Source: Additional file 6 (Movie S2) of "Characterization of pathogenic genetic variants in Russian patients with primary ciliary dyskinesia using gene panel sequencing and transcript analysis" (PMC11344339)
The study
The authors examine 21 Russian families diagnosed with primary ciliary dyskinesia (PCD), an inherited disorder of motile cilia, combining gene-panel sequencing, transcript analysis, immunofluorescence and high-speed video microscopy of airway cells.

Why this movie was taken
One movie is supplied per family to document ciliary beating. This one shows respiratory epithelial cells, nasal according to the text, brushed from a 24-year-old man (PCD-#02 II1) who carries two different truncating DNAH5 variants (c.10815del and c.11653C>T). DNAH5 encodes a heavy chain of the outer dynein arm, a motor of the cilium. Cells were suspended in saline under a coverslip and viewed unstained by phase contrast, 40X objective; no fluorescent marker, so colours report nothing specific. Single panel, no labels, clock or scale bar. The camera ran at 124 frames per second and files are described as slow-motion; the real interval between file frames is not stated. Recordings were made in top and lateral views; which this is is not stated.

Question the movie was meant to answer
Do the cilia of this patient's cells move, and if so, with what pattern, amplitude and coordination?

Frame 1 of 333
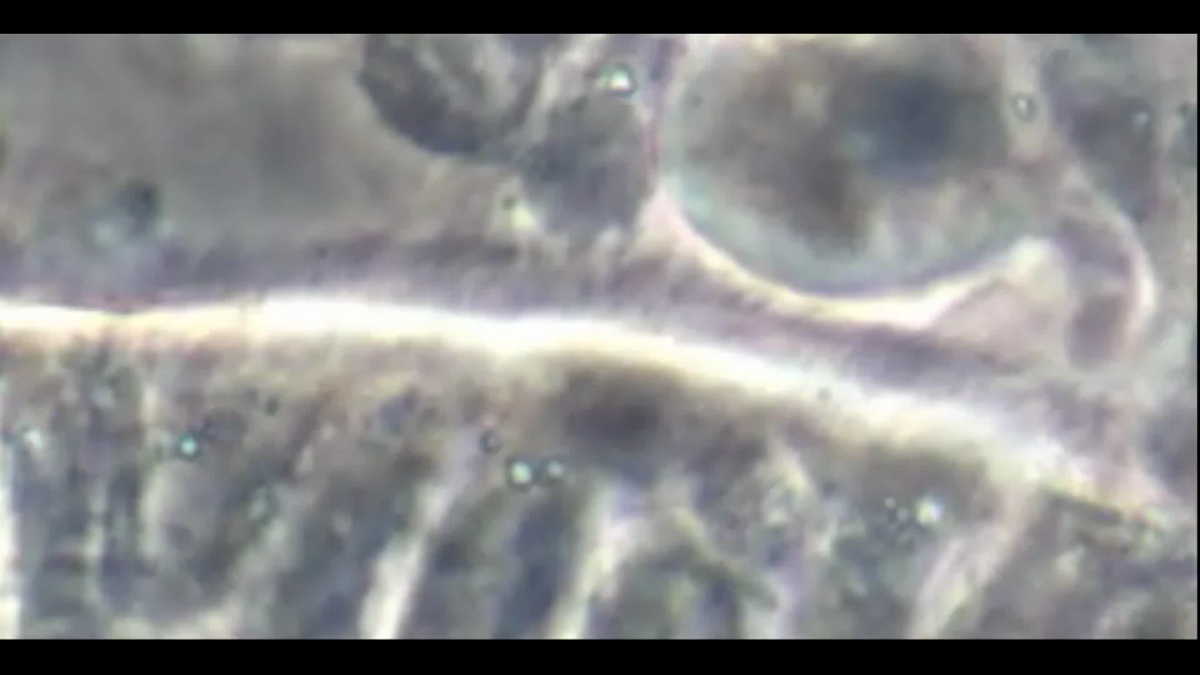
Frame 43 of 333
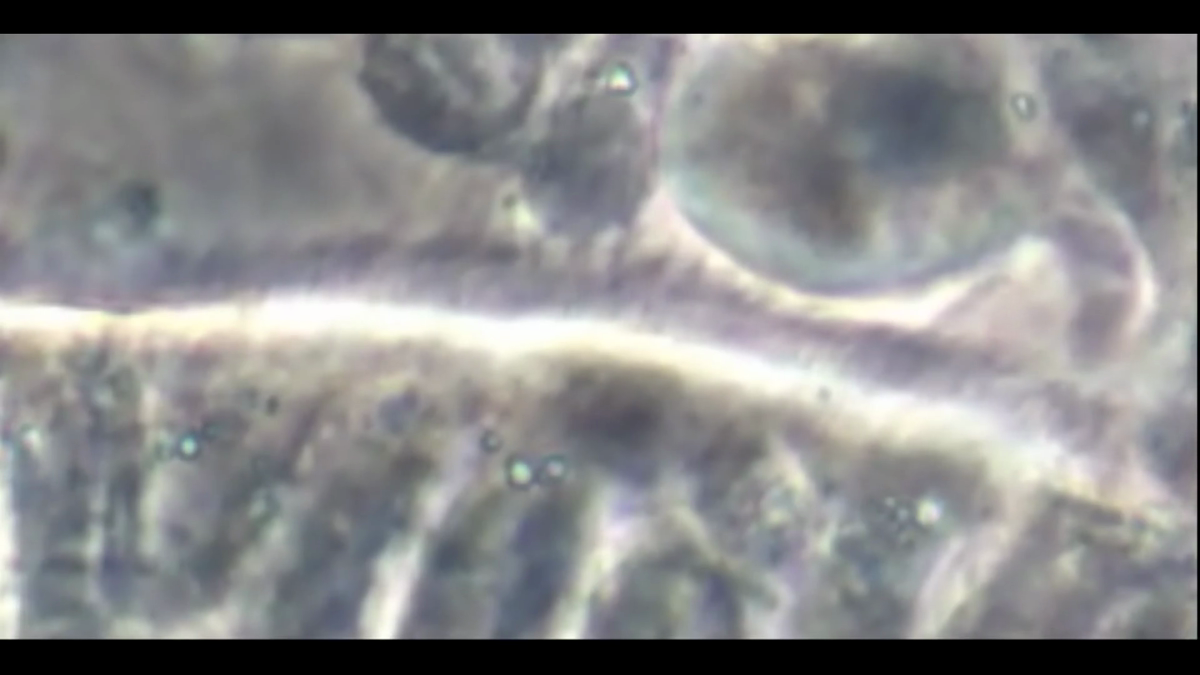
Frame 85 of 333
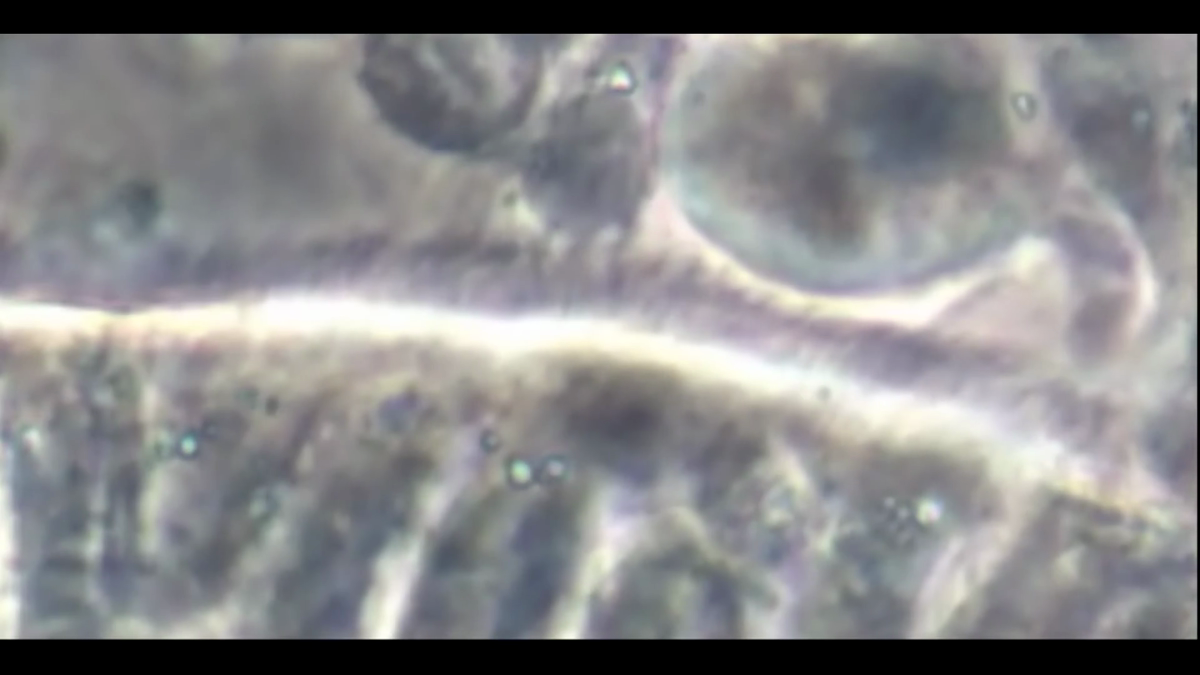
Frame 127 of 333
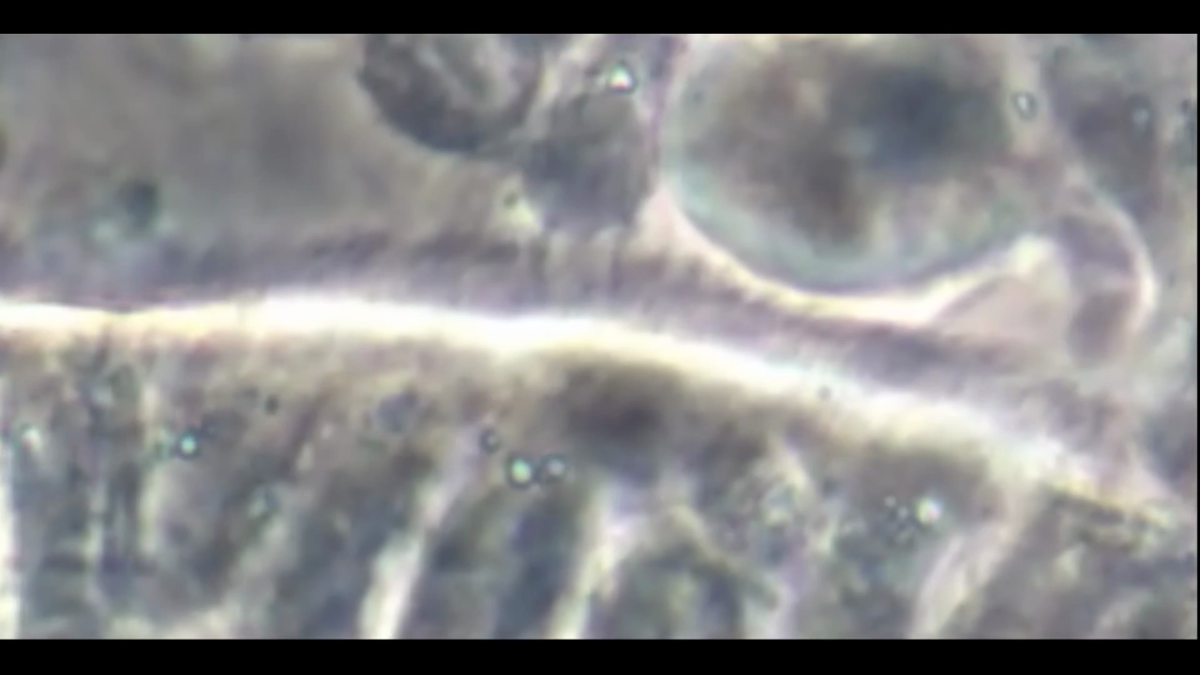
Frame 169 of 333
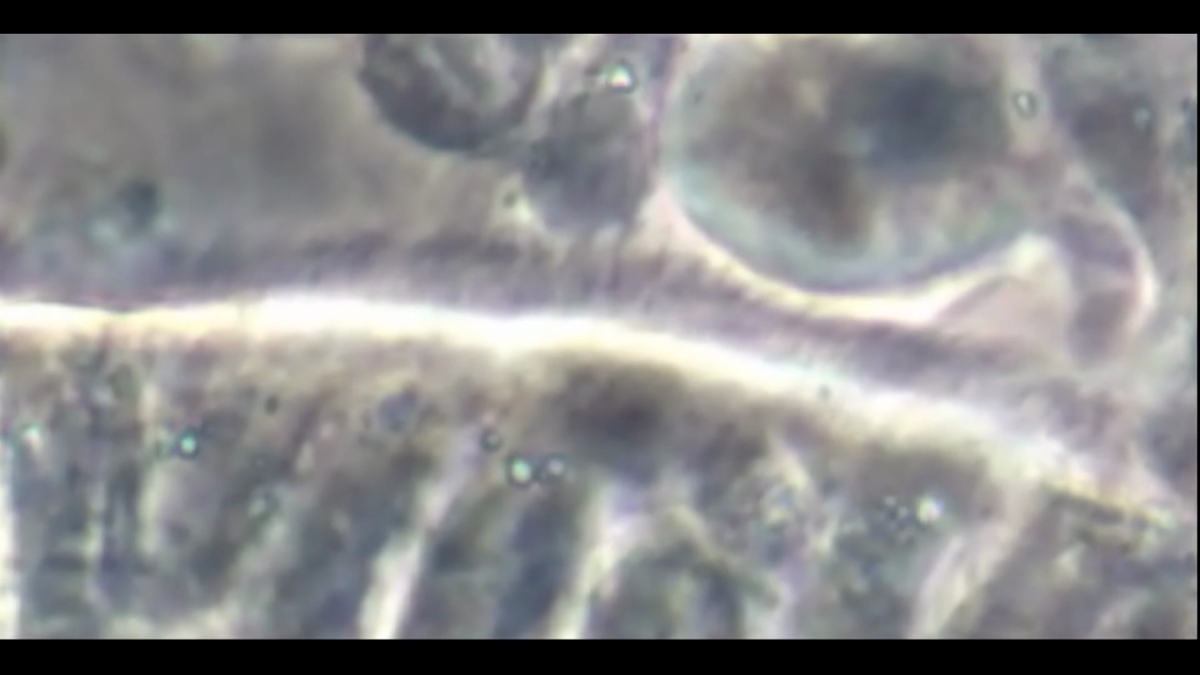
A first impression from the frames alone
One small ciliary group keeps rearranging without beating while the rest of the fringe looks still. Seen: the shafts change spacing and contrast through the recording. They look separate in some frames (about 57-76, 127-171), close up around 197-236, separate again after 237-243, part around 272-290 and bundle again, with no return cycle or shared rhythm. Measured earlier: local shifts of a few percent to about a tenth of a cilium's length. Established: dynein heavy chains remain in the inner arms when outer arms are lost, and minimal motion is reported in some DNAH5 patients. Inference: motion restricted to one patch could mean a few cilia with residual activity, cell-to-cell differences in viability, or local fluid motion. Calling the sample simply immotile would miss this.

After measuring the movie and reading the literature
Slow, patchy ciliary shuffling in a DNAH5 patient
In one strip of airway cells from a patient lacking the ciliary motor protein DNAH5, clear slow and irregular shifting of cilia is seen only beside loose cells; whether weak motor activity or contact with those drifting cells causes it is untested.

The test that would name the cause, stopping dynein while watching the same cilia with a passive bead in the gap, cannot be run on this recording. The cause is therefore untested.

What is seen: this patient's cilia lack DNAH5 (Fig. 1B). With the epithelium held fixed computationally, 6 of 21 windows along the fringe change clearly, and all 6 lie beneath or beside loose cells. Shafts there shift sideways by up to about a tenth of the fringe height, most in the mid to distal fringe and least near the epithelial base. Most power lies below 4 Hz, assuming one file frame per camera frame, while the same measure finds true beating in the HYDIN-patient movie. This is shuffling, not beating.

The first reader was partly right. The arrangement held at about frames 205-236 and its return are real, although the jump at 241 is partly a frame or codec discontinuity. There is return: one spot swings back and forth irregularly, with no significant rhythm. And 'the rest looks still' needs care: motion continues beneath the rounded body, and some faint windows at left overlap the patch once corrected for contrast.

Residual inner-arm dynein leads narrowly (about 42%). Swings reverse while the loose cells drift smoothly, and in another DNAH5 patient all 17 free-fringe windows move without contact. That patient has a splice variant and may retain DNAH5. Passive snagging (about 38%) is nearly as likely, because activity sits where loose cells touch; in PCD-#01 it is also strongest near a floating cell. Coupling between patch and loose cell is weak (p=0.031), with a borderline control cell and unknown direction. A CFAP300 patient's fringe, called totally immotile, also changes slowly in 1 of its 2 segments. So slow change is neither specific to DNAH5 nor proof of motor activity.

The paper already describes this movie as 'immotile cilia or cilia with chaotic rigid strokes'; the patient's supplementary panel adds no motion data. Flicker below 5 Hz and minimal residual movement in DNAH5 patients are known, though three patients with DNAH5 truncations were reported immotile. What remains is one measured, localised example, and a caution: slow shifting where loose cells press on a fringe should not be scored as residual motility without a control.

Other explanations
1. Passive contact (about 38%): tips snag on and slip off loose cells. For: 6 of 6 active windows beside such cells; loose-cell irregularities partly predicted by patch motion (R2 0.42, null median 0.21, p=0.031; direction unknown). Against: smooth drift yet reversed swings; the sideways movement is not significant (p=0.123); a neighbouring control cell is borderline too (p=0.058, 0.072), so coupling may be non-specific. A line at the crowded end of the CFAP300 strip was quiet (1.4-2.1), weak evidence. 
2. Local flow or jostling of floppy cilia or mucus strands (about 15%). For: aperiodic; slow change in a fringe called immotile (CFAP300 segment 1). Against: fluid and left fringe quiet; no particle in the gap, so flow was not measured. 
3. Drift, focus or compression as main cause (under 5%): patch excess survives registration; only the 241-242 abruptness is partly artefact. 
Separately, about 15% that moving shafts belong to the loose cell; amplitude falling toward the epithelial base speaks against. Cell-to-cell viability differences are untested and could accompany any of these.

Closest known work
PMC11344339 (source, opened in passages): same movie; immotile or chaotic rigid strokes. Differs: no location, amplitude or timing; fast strokes are not evident in this clip. 
PMC8348038 (opened in passages), nearest outside paper: outer-arm genes including DNAH5 give non-motile or flickering cilia below 5 Hz; DNAH5 listed 'immotile or stiff'. 
PMC11874857 (opened in passages): 25 of 83 DNAH5 patients (30.1%) dyskinetic, a class including minimal residual or stiff movement; 58 of 83 immotile. 
PMC12310455 (opened in passages): 3 patients with DNAH5 truncation or deletion, all immotile by HSVM (data not shown); this goes against residual activity. 
PMC13256310 (abstract only): total immotility in a DNAH5 patient. 
Left as new: only a measured location, amplitude and slowness in one strip.

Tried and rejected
Genotype contrast (DNAH5 moves, CFAP300 does not): rejected after window-by-window counting, because CFAP300 segment 1 changes slowly. Drift: about 4.5 px vertical drift and a field-wide wobble removed; excess survives. Compression: steps at 241-242 and 250-251, no exact duplicates. Hidden rhythm near 2.2 Hz: not significant. Contrast alone: does not remove the patch-scale excess, but single faint windows overlap. First registration script failed and was replaced. Maps of PCD-#05 and HYDIN contaminated by a scene cut, redone per segment. Kymograph lines beyond x about 850 leave the fringe and were not used. Literature searches for passive or contact-induced motion of immotile cilia found nothing direct.

